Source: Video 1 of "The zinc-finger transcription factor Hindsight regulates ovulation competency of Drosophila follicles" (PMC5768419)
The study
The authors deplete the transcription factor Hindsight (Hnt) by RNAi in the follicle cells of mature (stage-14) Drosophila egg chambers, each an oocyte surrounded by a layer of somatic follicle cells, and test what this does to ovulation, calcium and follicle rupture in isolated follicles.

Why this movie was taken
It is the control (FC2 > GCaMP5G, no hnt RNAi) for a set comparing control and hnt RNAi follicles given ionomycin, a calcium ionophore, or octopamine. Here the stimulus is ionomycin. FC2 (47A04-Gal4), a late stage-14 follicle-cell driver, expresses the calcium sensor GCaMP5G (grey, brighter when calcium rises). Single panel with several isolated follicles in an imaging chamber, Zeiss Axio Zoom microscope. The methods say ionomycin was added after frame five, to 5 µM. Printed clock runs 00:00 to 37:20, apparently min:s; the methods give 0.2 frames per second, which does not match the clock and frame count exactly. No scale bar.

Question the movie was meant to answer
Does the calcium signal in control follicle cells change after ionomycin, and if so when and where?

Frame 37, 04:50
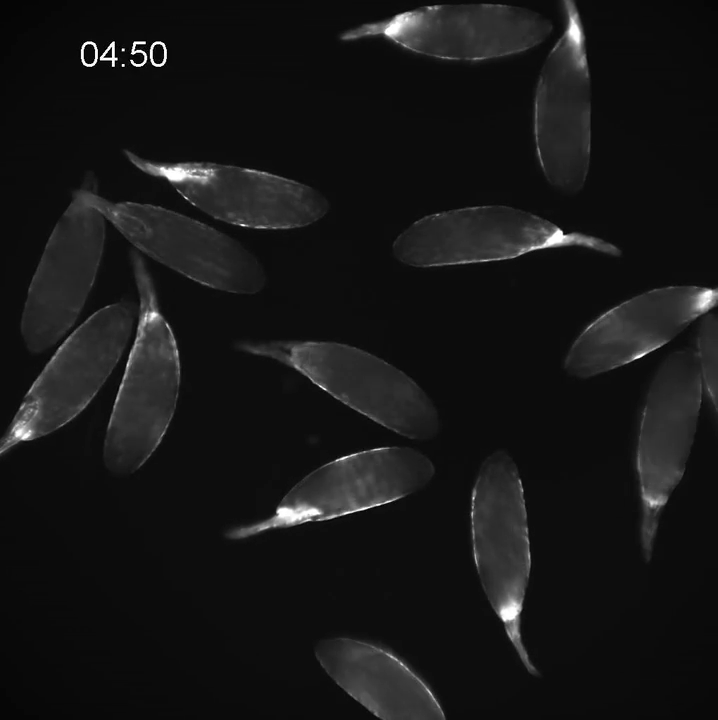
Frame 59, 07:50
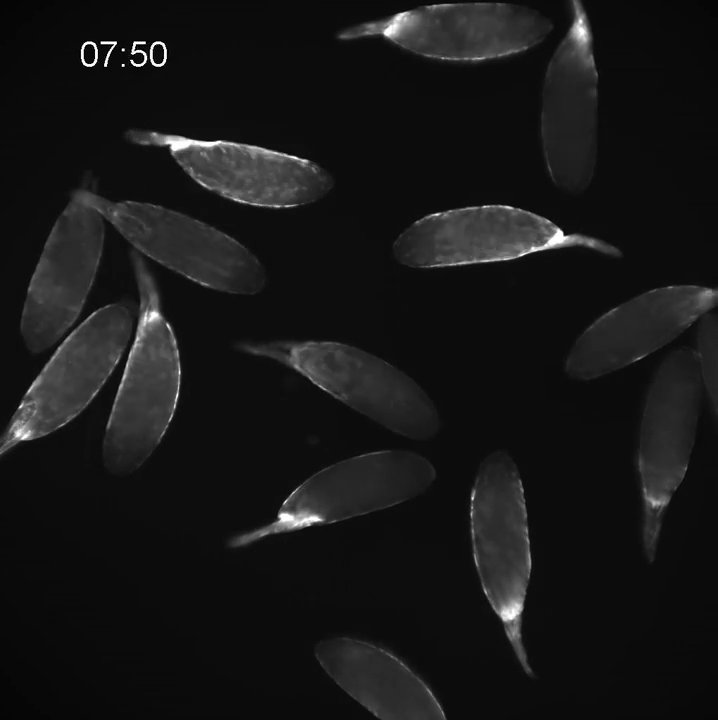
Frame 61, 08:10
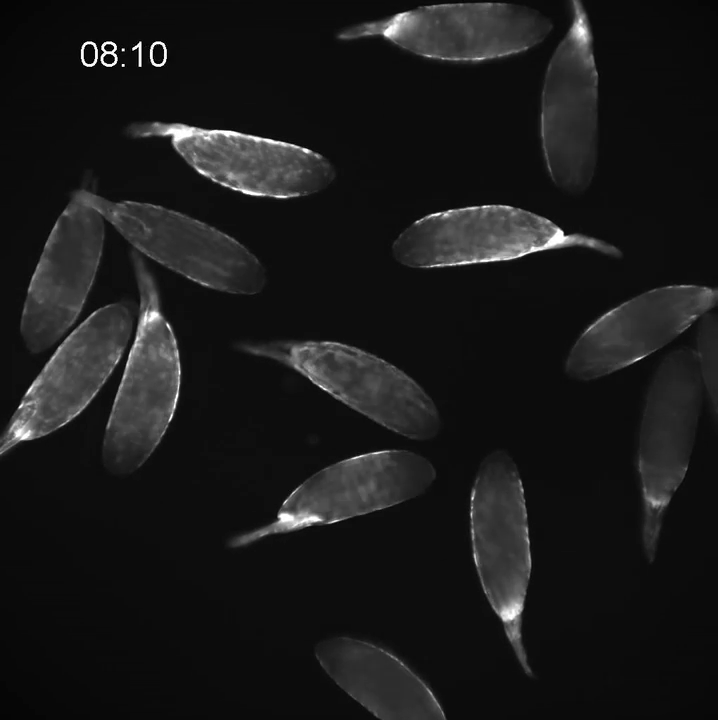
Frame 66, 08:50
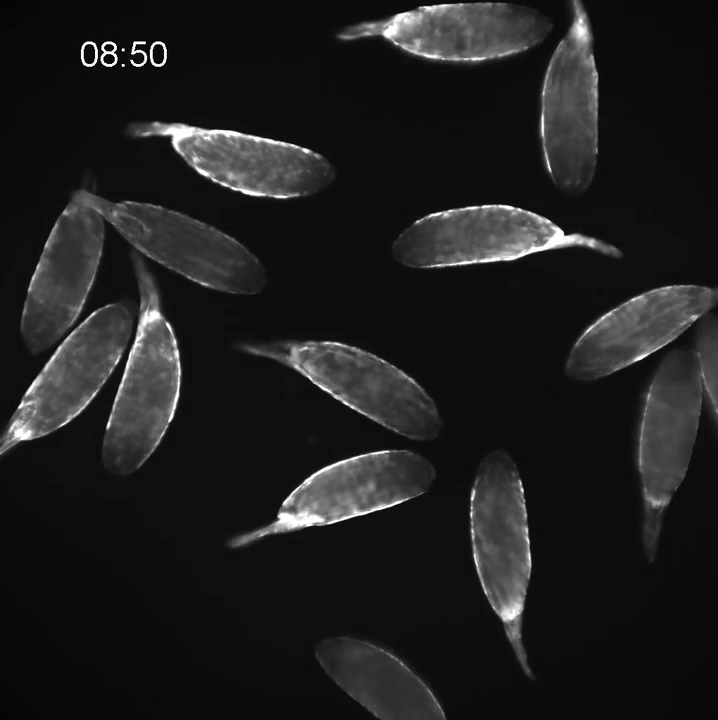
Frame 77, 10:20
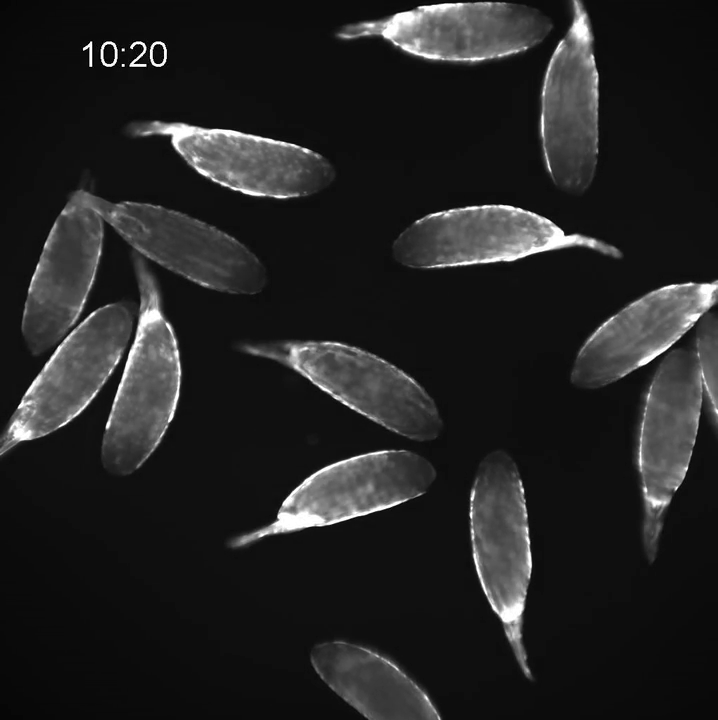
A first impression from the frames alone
Two pulses and the sustained rise are spaced about three minutes apart, as if the plateau were a third pulse that fails to end. Seen: shared GCaMP5G peaks fall near 02:10 and 04:50 to 05:30, and the sustained rise takes off at about 07:20 to 08:50, roughly when a third peak would be due. Established: calcium stores, pumps and channels can make minute-scale oscillations, and ionomycin usually gives a graded rise. Inference: ionomycin may first drive a slow store-based oscillator that then locks on once entry exceeds pumping. The near-equal spacing across separate follicles is not explained by the background. Three events are too few to establish a period, and an unrecorded bath disturbance could set the timing.

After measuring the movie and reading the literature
Two early calcium pulses, then a separate rise
After ionomycin was added, 8 of 14 control fly follicles in one dish showed two near-synchronous calcium pulses about three and a half minutes apart, but the lasting rise came in all 14, in an order set by position in the dish and not measurably by pulse timing, so calling it a third, stuck pulse is not supported.

What could not be tested comes first: drug arrival was not imaged, there is no vehicle control and no second control dish with ionomycin, and one test of my explanation, the direction of spread within follicles, was null.

The pattern is real but narrower than written. In this dish 8 of 14 follicles show two clear calcium pulses by an explicit rule, one is borderline and five fail. Peaks fall near 1.5-2.2 and 5.1-5.5 min, 3.46 +/- 0.20 min apart in nine follicles. Background is steady and some neighbours are flat, so lamp or gain cannot make them. A jump at frame 6 marks the addition. All 14 follicles then rise, at 7.8-9.3 min, so mean spacing is similar, with larger spread.

The 'third pulse that fails to end' is not supported. If the rise were the next cycle of each follicle's oscillator, its time should follow that follicle's pulses. No link was found (rho 0.13, p 0.73, n 9), though the pulses are so synchronous that this test is weak. Position matters instead: upper-left follicles rise first and the bottom one last (planar fit p 0.013; distance test with its origin re-chosen in each permutation, p 0.001), while pulse 2 shows no such order (p 0.66). The five follicles without clear pulses rise on the same schedule as the others.

Other dishes mostly agree. No segmented follicle in Videos 2, 3 or 4 has two pulses (0 of 31), yet follicles there rise minutes after addition. Position sets the order in Videos 3 and 4 (p 0.002 and below 0.001) but not significantly in Video 2 (p 0.07), and the direction differs between dishes. Video 4 used octopamine, which acts on a receptor, and the same laboratory earlier reported a six-minute delay to it. I infer that the added drop takes minutes to reach the follicles.

What starts the pulses is open: handling, vehicle, early low ionomycin, or activity already running. Their absence in both knockdown ionomycin dishes might mean they need Hnt, but it is one dish per condition and the control octopamine dish lacks them too. Stage-8 follicle cells and wing discs are known to make recurring calcium waves.

The source paper already plots both pulses and the rise in its mean control trace, with no comment in the text read; Figure 6 shows only rupture and Mmp2 endpoints. What remains new is small: the per-follicle count and the position order of the rise. Vehicle addition, a longer baseline, a dye marking arrival and replicate control dishes would decide.

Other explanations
1. First reader's: ionomycin-driven store oscillator that locks on its third cycle. For: near-equal mean intervals; most pulsers rise from the trough. Against: 5 of 14 follicles without clear pulses rise on the same schedule; rise follows position and not measurably phase. A third cycle may begin as the drug arrives: L has a shoulder before its late rise. Low-power phase test, so not excluded; about 0.12.
2. Pulses from early low ionomycin releasing stores. For: the control octopamine dish has none (0 of 11 follicles). Against: no position order of pulses; 0 of 20 follicles in the two hnt RNAi ionomycin dishes. Untested; about 0.35 for the pulses; compatible with the best explanation.
3. Pulses from mechanical/osmotic disturbance or vehicle. For: start soon after the frame-6 jump, larger here (5.8) than in Videos 2-6 (1.0-3.7; not normalised for field brightness); near-synchronous without gradient. Against: five dishes with jumps lack them; no vehicle control. About 0.4 for the pulses.
4. Activity already running before addition, or an hnt-dependent difference. Five-frame baseline; one dish per condition. About 0.2 for the pulses.
5. Focus, lamp or gain artefact for the pulses: background steady, neighbours flat; below 0.03.

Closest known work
Nearest: PMC5768419 (source, opened): Fig 6-supp 1D plots the same two pulses and rise. What is left: that only 8 of 14 follicles carry both pulses, and that rise order follows position and not measurably pulse phase.
PMC4608792 (opened): same driver, sensor and follicles; signal rose about six minutes after octopamine; same delay, different stimulus; no pulse description in passages read.
PMC5256874 (opened): periodic gap-junction calcium waves in stage-8 follicle cells; younger, no ionophore, not reported as synchronous between chambers in passages read.
PMC5317010 (opened) and PMC4980486 (opened): wing-disc calcium oscillations after fly extract or mechanical stress (period 13.9 +/- 3.4 min ex vivo in the latter); different tissue and period.
PMC6065002 and PMC7239656, opened: ionomycin on mature follicles for rupture or superoxide; no pulses in passages read.
Searches on ionophore-driven oscillation were read as titles/abstract openings only; none matched.

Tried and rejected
- Frame-wide brightness as the source of pulses: rejected.
- Splice: in the pulse window the only jump is at frame 6.
- Threshold segmentation merged touching follicles in main, so hand-placed axes were used. The C_upL strip was partly off its follicle before it moved at frames 56-60; its rise was re-measured by tiles.
- Half-rise of pulse 1 failed in 7 of 14 follicles; peak times and tile maps used instead.
- First distance test (rho 0.82) chose its origin as the earliest follicle and was circular; replaced by a permutation that repeats the choice.
- Tile-level gradients in Videos 2-4 are pseudo-replicated; replaced by per-follicle permutation, after which Video 2 is not significant.
- First count of nine two-pulse follicles was by eye; an explicit rule gives eight.
- Within-follicle direction as a test of the drug front: null.
- Detector check: tile counting finds the visible pulses in main and the octopamine peak in Video 4.

